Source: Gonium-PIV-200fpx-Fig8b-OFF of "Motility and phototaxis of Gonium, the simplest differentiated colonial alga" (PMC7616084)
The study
The authors combine tracking, flow measurement, high-speed imaging and modelling to ask how colonies of the green alga Gonium pectorale swim and steer relative to light. A 16-cell colony is a flat plate of 4 central and 12 peripheral cells, each with two flagella.

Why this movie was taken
It appears to be the raw footage behind the flow map in Fig. 8(b), the condition before light stimulation (blue LED off). A 16-cell colony is held by gentle suction on a glass micropipette (right), seen from its posterior side, flagella pointing away from the viewer. No fluorescent marker is described; the image is greyscale. Micro-PIV computes fluid velocity from image motion; the small suspended particles are presumably the tracers. Flow on the pipette side is not considered reliable. The blue LED, when used, lies beyond the bottom of the image. The file name implies 200 frames per second (332 frames, about 1.7 s if none were skipped). No clock or scale bar; pipette inner diameter is about 20 µm.

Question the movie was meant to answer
Without blue light, what is the pattern and speed of the fluid flow around the held colony, and how does it compare between its sides?

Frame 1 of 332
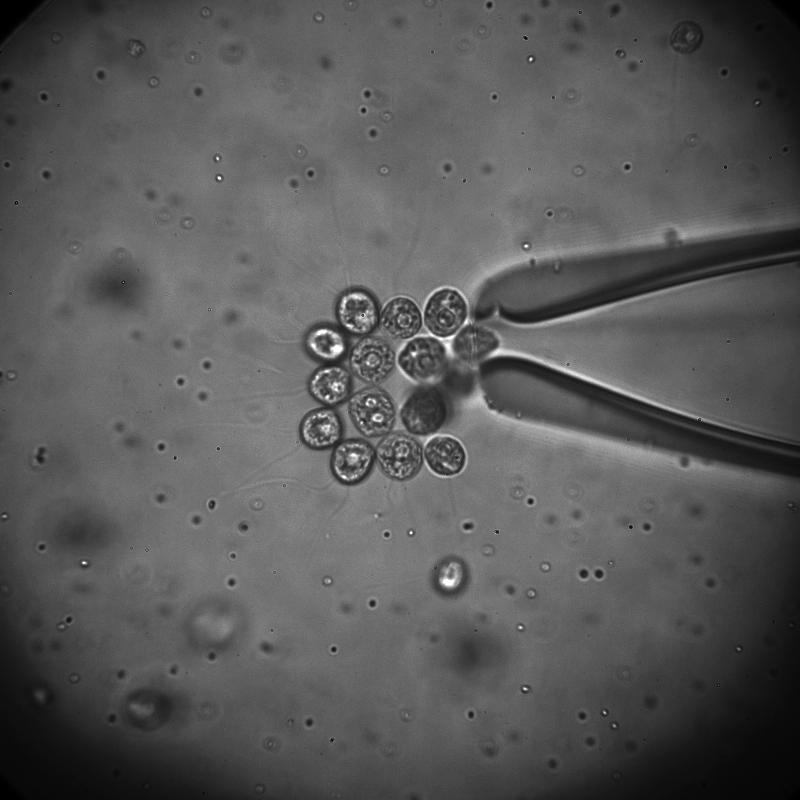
This Gonium colony is a flat plate of biflagellate, Chlamydomonas-like cells joined by extracellular matrix. Four central cells sit inside a ring of peripheral cells, and about fifteen cells can be made out, with those at the pipette mouth blurred or overlapped. From other work, the central flagella beat in a breaststroke that mainly pushes the colony forward, while the peripheral pairs beat nearly in parallel along slanted planes, giving both thrust and spin about the colony's axis. Each cell has an eyespot, and there is no nervous system, so steering must come from each cell adjusting its own beat to the light it senses as the colony turns.

Suction on the cells at one edge stops the colony from swimming or spinning, so its flagella should drive the surrounding water instead, carrying the suspended particles. With the blue LED off, the experiment asks for the baseline: whether the two free flanks pump equally before light could bias one of them.

The colony looks intact, its free peripheral cells rounded and in ordered contact. They extend long, faint flagella outward, several times finer than the cells are wide, so the main pumping organs are present and unobstructed away from the glass. One frame cannot show beating or flow; particle displacement must reveal those.

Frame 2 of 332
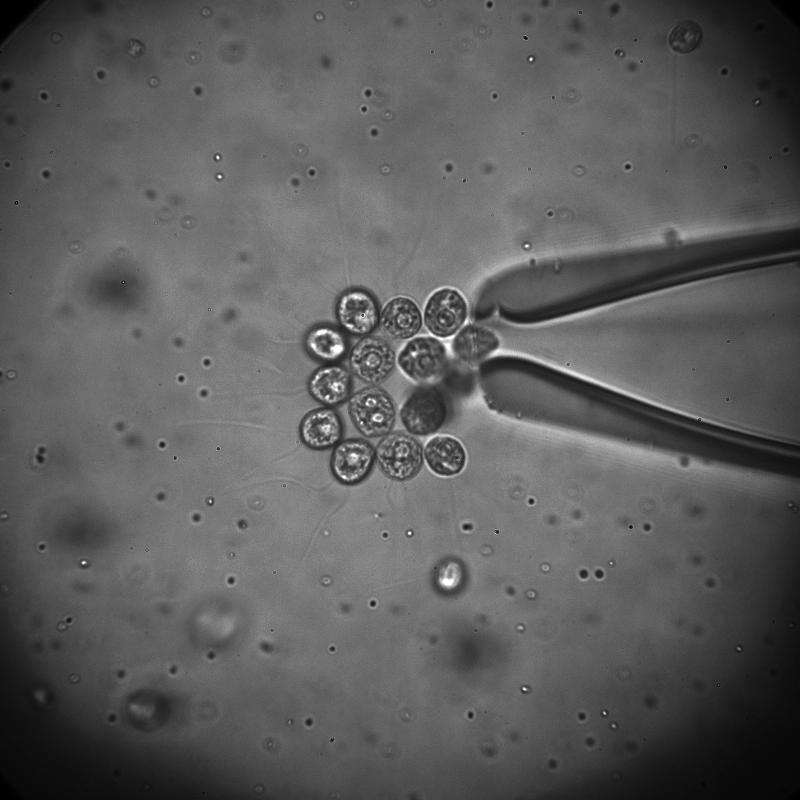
The peripheral flagella are beating, and the colony is already dragging the water round itself. Over one frame (about 5 ms at 200 frames per second, a fraction of a beat in related algae), the flagellum of the corner cell farthest from the pipette on the LED side swings into view as a long curved filament. A neighbour's flagellum becomes clearer, while the cell bodies stay put.

Nearby particles shift by only a pixel or two, but coherently: toward the pipette on the flank away from the LED, away from it on the LED-side flank, and from the LED side toward the opposite flank past the free edge. This is a clockwise swirl, probably the reaction to the slanted peripheral strokes that would spin a free colony the opposite way. Both free flanks contribute, but one step is too noisy to rank them. A single cell on the LED side has a faint flagellum and might disturb flow locally.

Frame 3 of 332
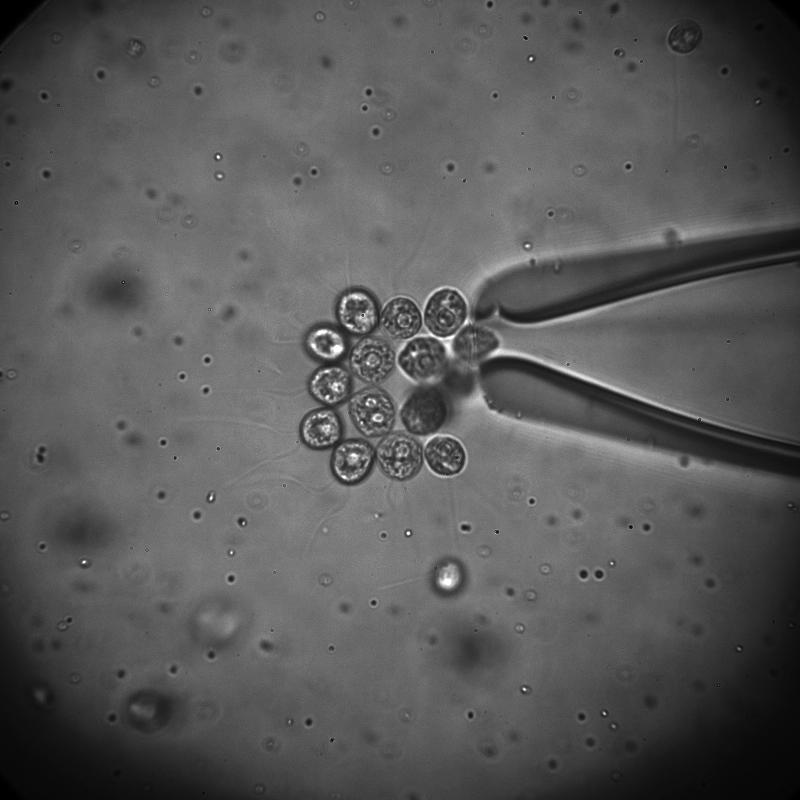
The colony keeps driving the same clockwise swirl, and this second step shows that the drift is sustained rather than a one-frame fluctuation. Particles just off the free edge, and above all one near its corner on the LED side, again advance two to three times as far as those on the flanks, which move slightly and in opposite directions. The strongest flow so far is therefore along the free edge, probably because its row of unobstructed peripheral flagella adds up there. The flanks still cannot be ranked.

On the LED-side corner cell, one flagellum bends more sharply near its base while the other changes little. The opposite corner cell's long filament is now visible only near its base, probably because its stroke carried it out of focus. These are partial strokes, too brief to show whether neighbours beat in phase.

The single cell on the LED side shifts by only a small fraction of its width, and its own long flagellum is now plainly visible reaching toward the free edge. It could therefore be carried by the colony's flow or moving itself, and this step is too small to tell which.

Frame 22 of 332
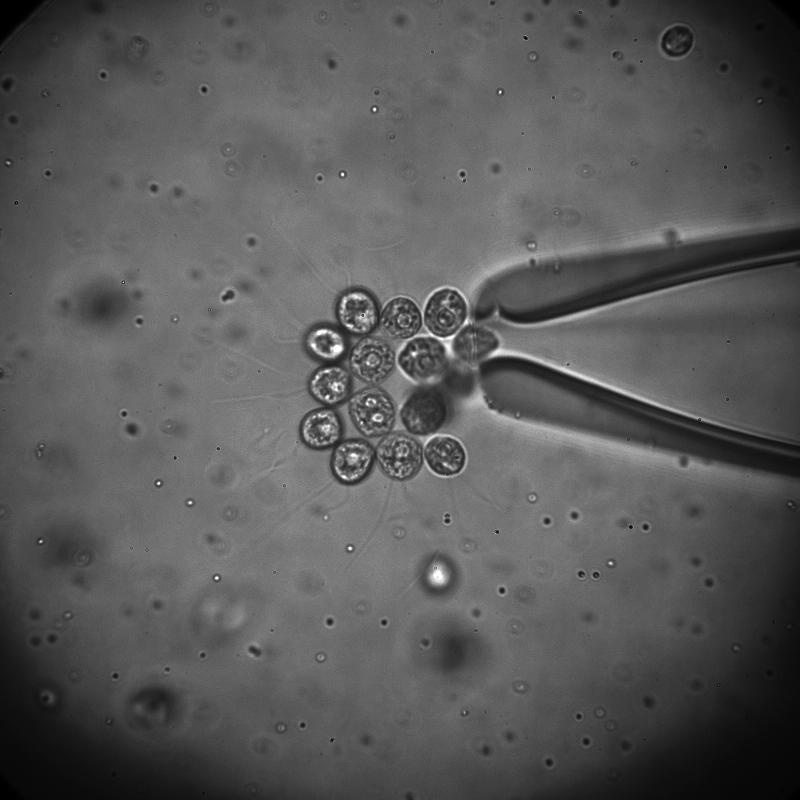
The colony's pumping turns out to be pulsed rather than steady, as expected when flagella alternate power and recovery strokes with almost no inertia. On the LED-side flank, nearby tracers first edge back toward the colony, then run outward and away from the pipette, and nearly stall at the end; the net shift is about a quarter to a third of a cell width in 19 frames. Tracers on the opposite flank still drift mainly toward the pipette, so the clockwise swirl persists as the average. A clump off the free edge advances more slowly overall than in the first two steps, which probably caught a fast phase, so flanks should be compared over whole beats.

The LED-side flagella go from bent shapes to a fan of straighter filaments as the tracers move outward, suggesting partly coordinated neighbours, though the beat frequency remains unresolved.

The single LED-side cell rocks opposite to nearby tracers, moving toward the colony while they run outward, and its long flagellum reorients meanwhile. It is probably propelling itself, at least in part.

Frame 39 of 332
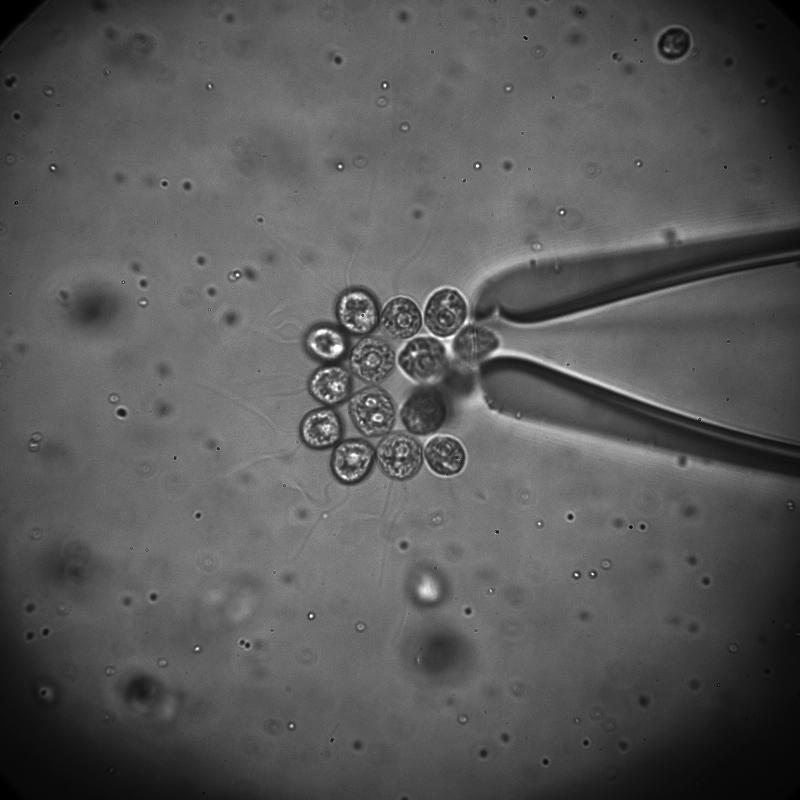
The colony repeats its pumping cycle and keeps the clockwise swirl going. On the LED-side flank, two tracers about three cell widths out first edge slightly toward the colony, until about frame 28. They then run away from the pipette, for a net shift of roughly 20 to 27 pixels in 17 frames. Together with the earlier pulse, this suggests a cycle of very roughly 20 frames, perhaps 10 Hz if the rate is 200 frames per second.

Nearby flagella change from a mostly straight fan to strongly bent filaments, so each is moving through different beat phases. A closer particle pair beside the flank moves early and then stalls, so pumping is probably not in unison along this side, though the self-propelling single cell could also disturb it.

Tracers at a similar distance on the opposite flank move about 19 to 25 pixels toward the pipette, and a clump off the free edge about 25. Over this interval the flanks look comparable, as expected without directional light.

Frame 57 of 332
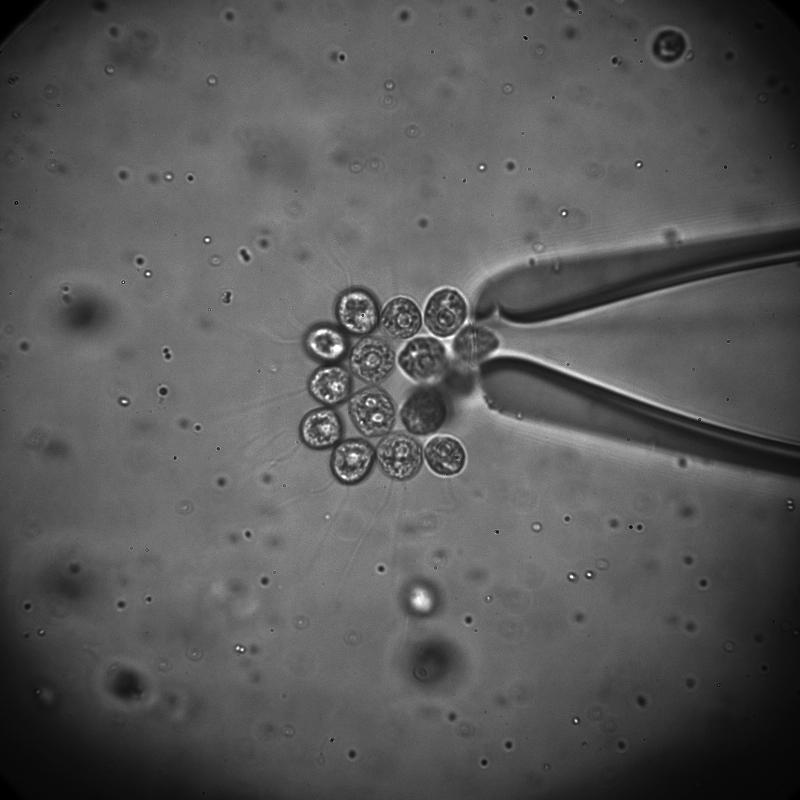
The colony completes another pumping cycle, and the flagella now show how the pulse arises. On the LED-side flank, filaments are folded or hooked until about frame 45, and a tracer two cell widths out pauses or slips slightly back around frame 48. The flagella then extend into a long, nearly straight fan that sweeps away from the pipette toward the free edge, and the tracer runs the same way. This fits recovery followed by a power stroke, with a straight flagellum dragging more water than a folded one. The previous surge began near frame 28, so the roughly 20-frame cycle recurs.

The time-averaged clockwise swirl continues. Tracers about three cell widths out move about a third of a cell width on the LED-side flank and slightly more on the opposite one, so there is still no clear bias between them. The single cell rocks outward, back toward the colony and outward again, this time in step with nearby tracers along that direction. The colony's pulses may therefore also move it, alongside the self-propulsion suggested by its earlier opposite rocking.

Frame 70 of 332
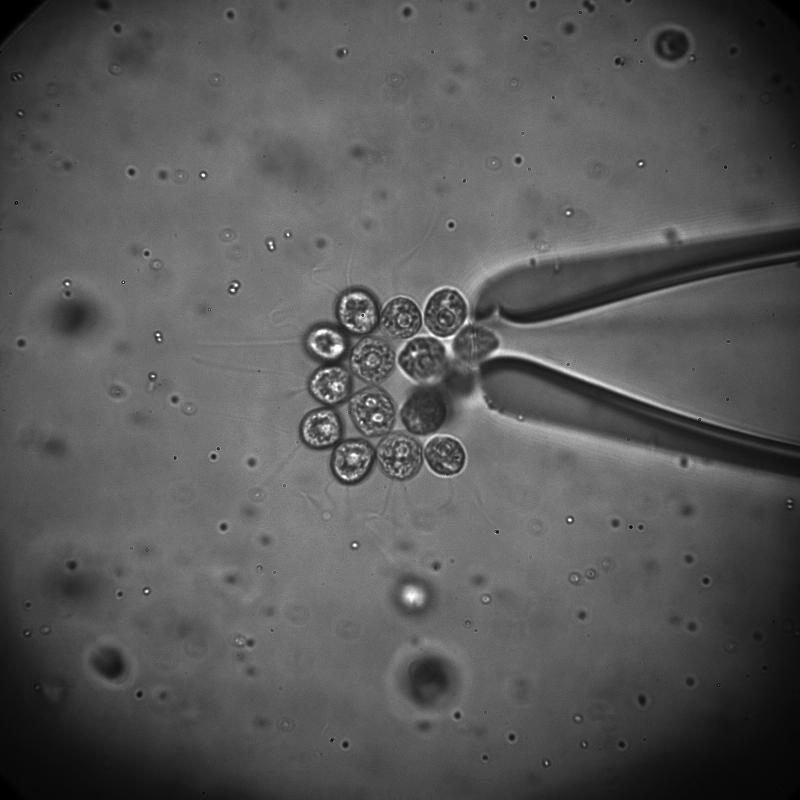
The colony finishes a power stroke on the LED-side flank and enters recovery. The fan of flagella there sweeps on, then buckles into hooks and S-shapes from about frame 63. A tracer two cell widths out runs about half a cell width away from the pipette by about frame 66, then slows and is drawn mainly toward the colony. The previous surge began near frame 48, so the cycle of roughly 20 frames still holds.

The flagella do not all share one phase: along the free edge, several are still long and straight at frame 70, while LED-side neighbours are folded. Such a lag would smooth the total drive around the rim.

On the opposite flank, close tracers move about two-thirds of a cell width toward the pipette, so the two flanks' pulses may partly overlap in time. This partial cycle cannot rank them.

The bright single cell slides a little away from the pipette and slightly toward the colony, then stalls as the tracers stall. The colony's pulses may account for part of this, but by frame 70 a long filament appears to reach from it toward the colony, so its own beating may also contribute.

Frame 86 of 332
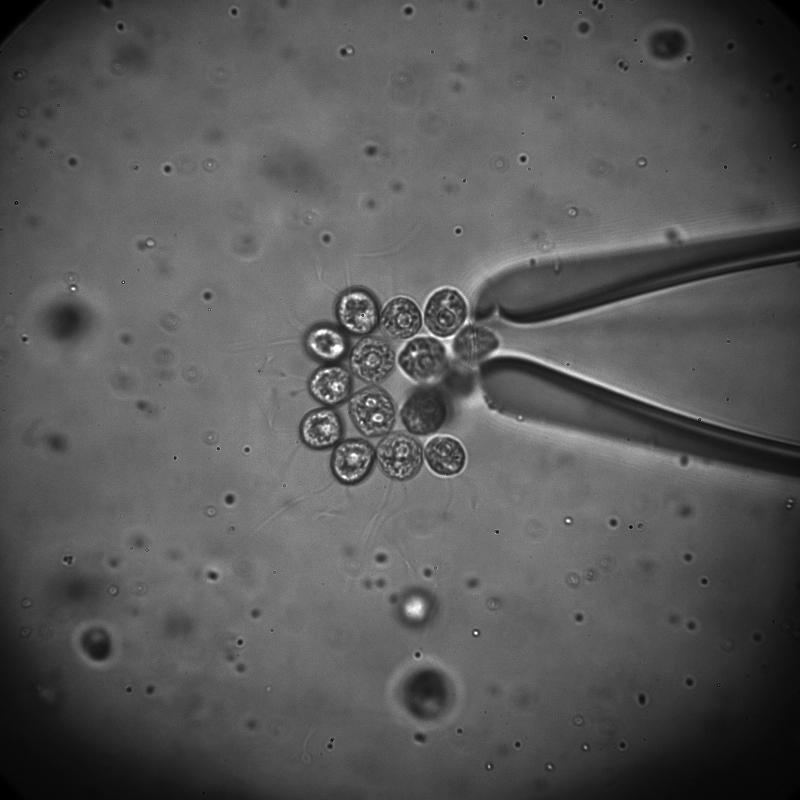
The LED-side flank goes from recovery into its next power stroke and keeps the clockwise swirl going. Its flagella are still hooked at about frame 73, then straighten into a long fan by frame 78 and sweep away from the pipette toward the free edge, beginning to curve again by frame 86. Tracers respond to the new stroke: one off the LED-side corner barely moves until frame 75, then covers most of its roughly 20-pixel path toward the free edge. The single cell slips slightly toward the pipette and then back, again largely following the pulse.

This surge begins near frame 76, about 28 frames after the last, so my roughly 20-frame cycle was too regular; 20 to 28 frames (perhaps 7 to 10 Hz at 200 frames per second) fits better.

Free-edge flagella, still extended early on, are partly hooked by frame 86, so the phase lag around the rim continues. Tracers beyond the opposite flank drift only about 7 to 10 pixels toward the pipette, but they lie at different distances and span a partial cycle, so this is not evidence of bias.

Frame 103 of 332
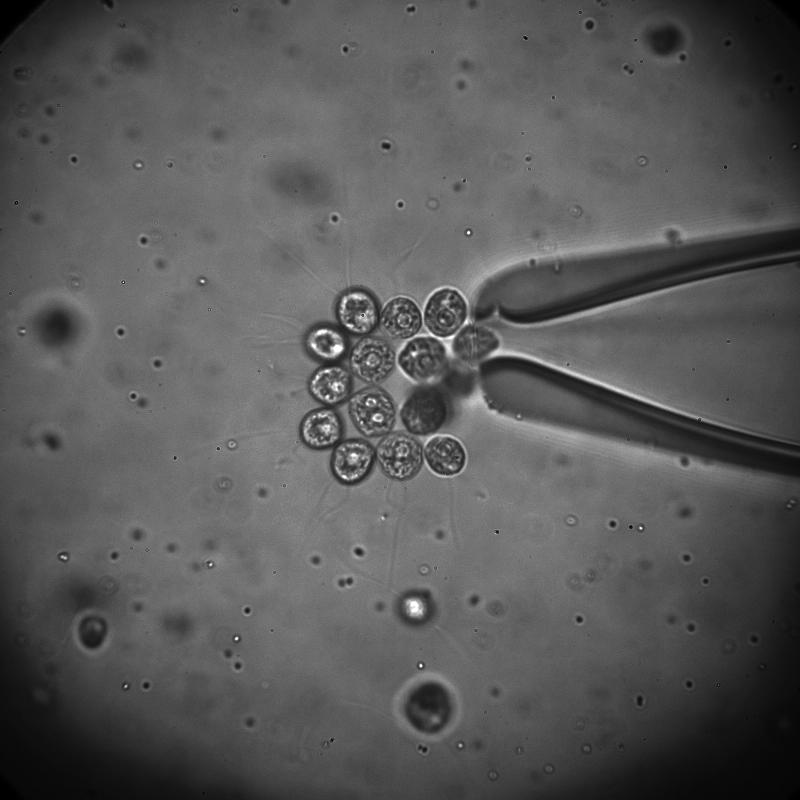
The colony passes through recovery on the LED-side flank and starts another power stroke, with its cells clearly out of step. Filaments on the mid-flank cells are bent until about frame 97, then extend straight outward by frame 103, while corner filaments stay long and straight until 97 and hook by 100. A tracer two cell widths out barely moves until about frame 92, then runs about two-thirds of a cell width toward the free-edge side, half of it after frame 100. This surge, about 20 to 24 frames after the last, fits the earlier range.

The single cell is drawn slightly toward the colony, then returns while that tracer runs past it. Faint filaments flank it, one toward the colony and one away, so its own beating probably contributes, and the nearby LED-side speed may be contaminated. Opposite-flank tracers move very unequally toward the pipette, from about a sixth of a cell width to two-thirds for one about two cell widths off the cells. The fastest tracers on the two flanks thus match, which gives no evidence of bias.

Several tracers also change from dark to bright or ringed while the held cells stay equally focused, suggesting flow along the colony's axis, probably from thrust.

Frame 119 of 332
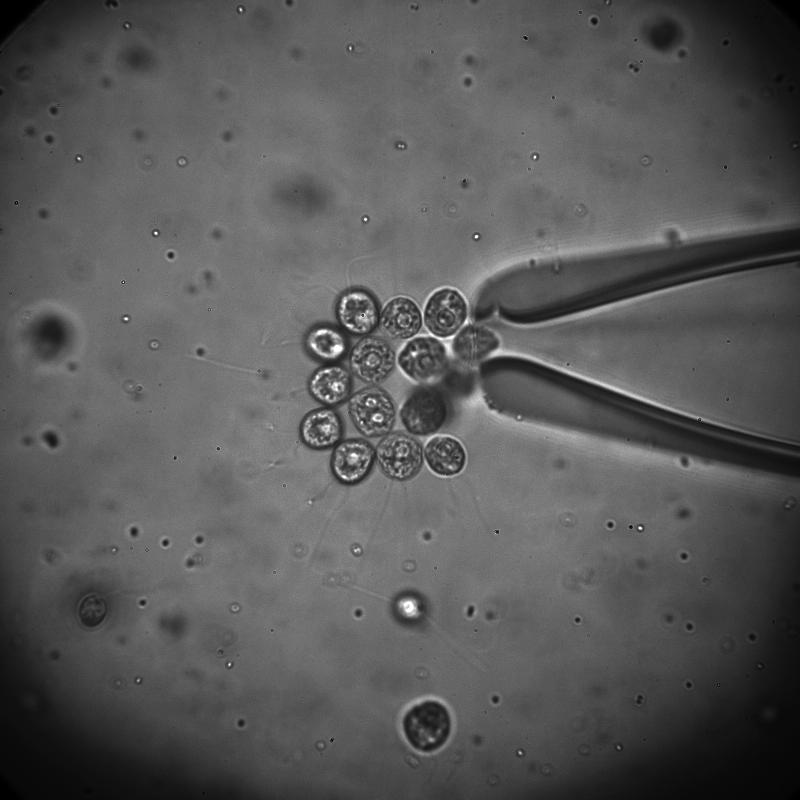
The colony recovers and begins another power stroke on the LED-side flank. Mid-flank flagella bend and hook by about frame 108, while tracers beside them nearly stall. By frame 116 the corner and mid-flank filaments form a straight fan, and by 119 tracers are moving away from the pipette again. This surge follows the last by about 16 to 20 frames, so the beat interval is irregular and slightly wider than I estimated.

On the opposite flank, a tracer almost two cell widths off the cells moves about three-quarters of a cell width toward the pipette, against only about a tenth to a half for LED-side ones. That window mostly covers LED-side recovery and tracer depths vary, so it is not yet evidence of bias.

The bright single cell slips away from the pipette until about frame 112, then partly back, opposite to nearby tracers. Filaments extend from both sides of it and change direction, so it is a biflagellate cell whose own beating drives much of this motion. Several LED-side tracers pass from dark to bright to ringed, further supporting axial flow.

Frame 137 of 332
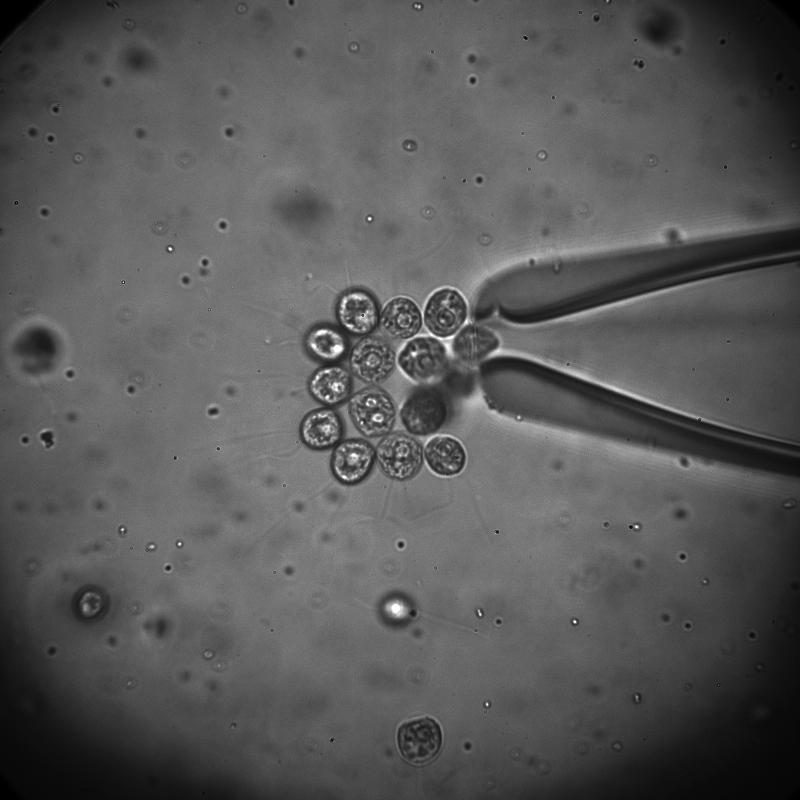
The LED-side flank completes its power stroke and enters recovery. Its long fan sweeps toward the free edge until about frame 125, then bends and arches by frame 134. A tracer about two cell widths out barely moves at first, runs away from the pipette between roughly frames 122 and 131, then nearly stalls after about 30 pixels. Corner and free-edge filaments are long and extended by frame 137 while mid-flank ones are folded, so the phase lag persists.

Opposite-flank tracers, mostly farther out, move 5 to 17 pixels toward the pipette. The clockwise swirl therefore continues, without a fair comparison of sides.

Other bodies move differently. The bright single cell slides steadily away from the pipette without the tracer's surge and stall, supporting self-propulsion. A large rounded cell farther out moves about 18 pixels, mostly away from the colony, and changes focus, while a blurred body beyond the free edge moves against the swirl. Both are probably swimming cells that could contaminate the distant flow map.

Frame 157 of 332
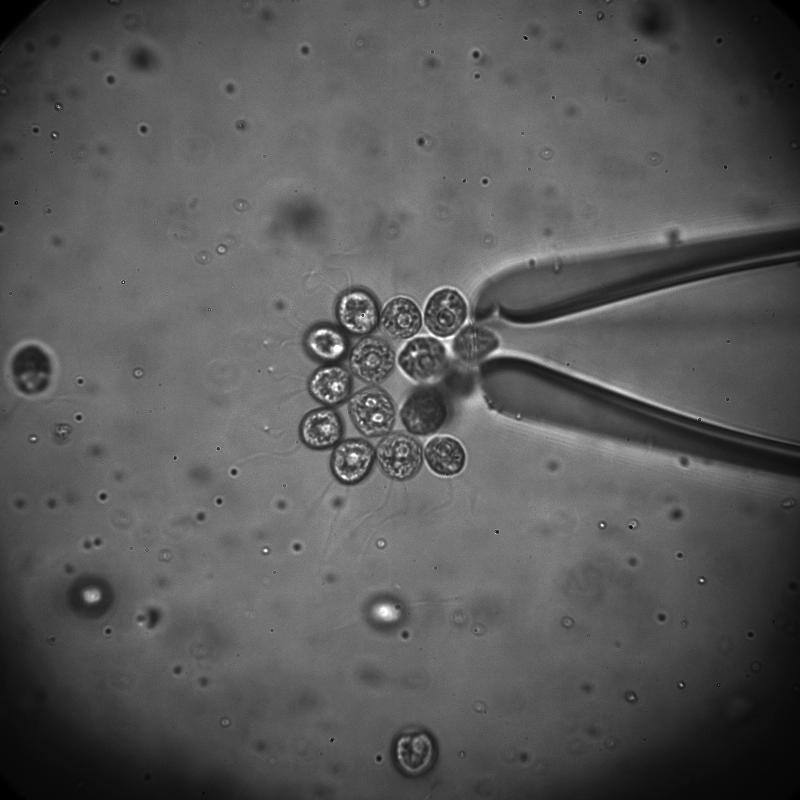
The colony's LED-side flank recovers and starts another power stroke, again out of step with its neighbours. Its corner flagella fold into hooks and S-shapes between about frames 144 and 150, while tracers two to three cell widths out mostly stall or are drawn slightly inward. By frame 154 the filaments form a long fan, and those tracers run some 13 to 20 pixels away from the pipette. This surge comes roughly 30 frames after the last, the longest gap yet, so the beat is irregular or a weak stroke was missed. Free-edge flagella do the reverse, straight near frame 147 and curled by 157.

Free-edge tracers pass from dark to bright to ringed as they move toward the opposite flank, so axial flow accompanies the swirl.

The bright single cell lingers, then moves outward with the surge, so flow carries it at least partly. The body beyond the free edge sharpens into a cell with a faint filament and still moves against the swirl, supporting active swimming.

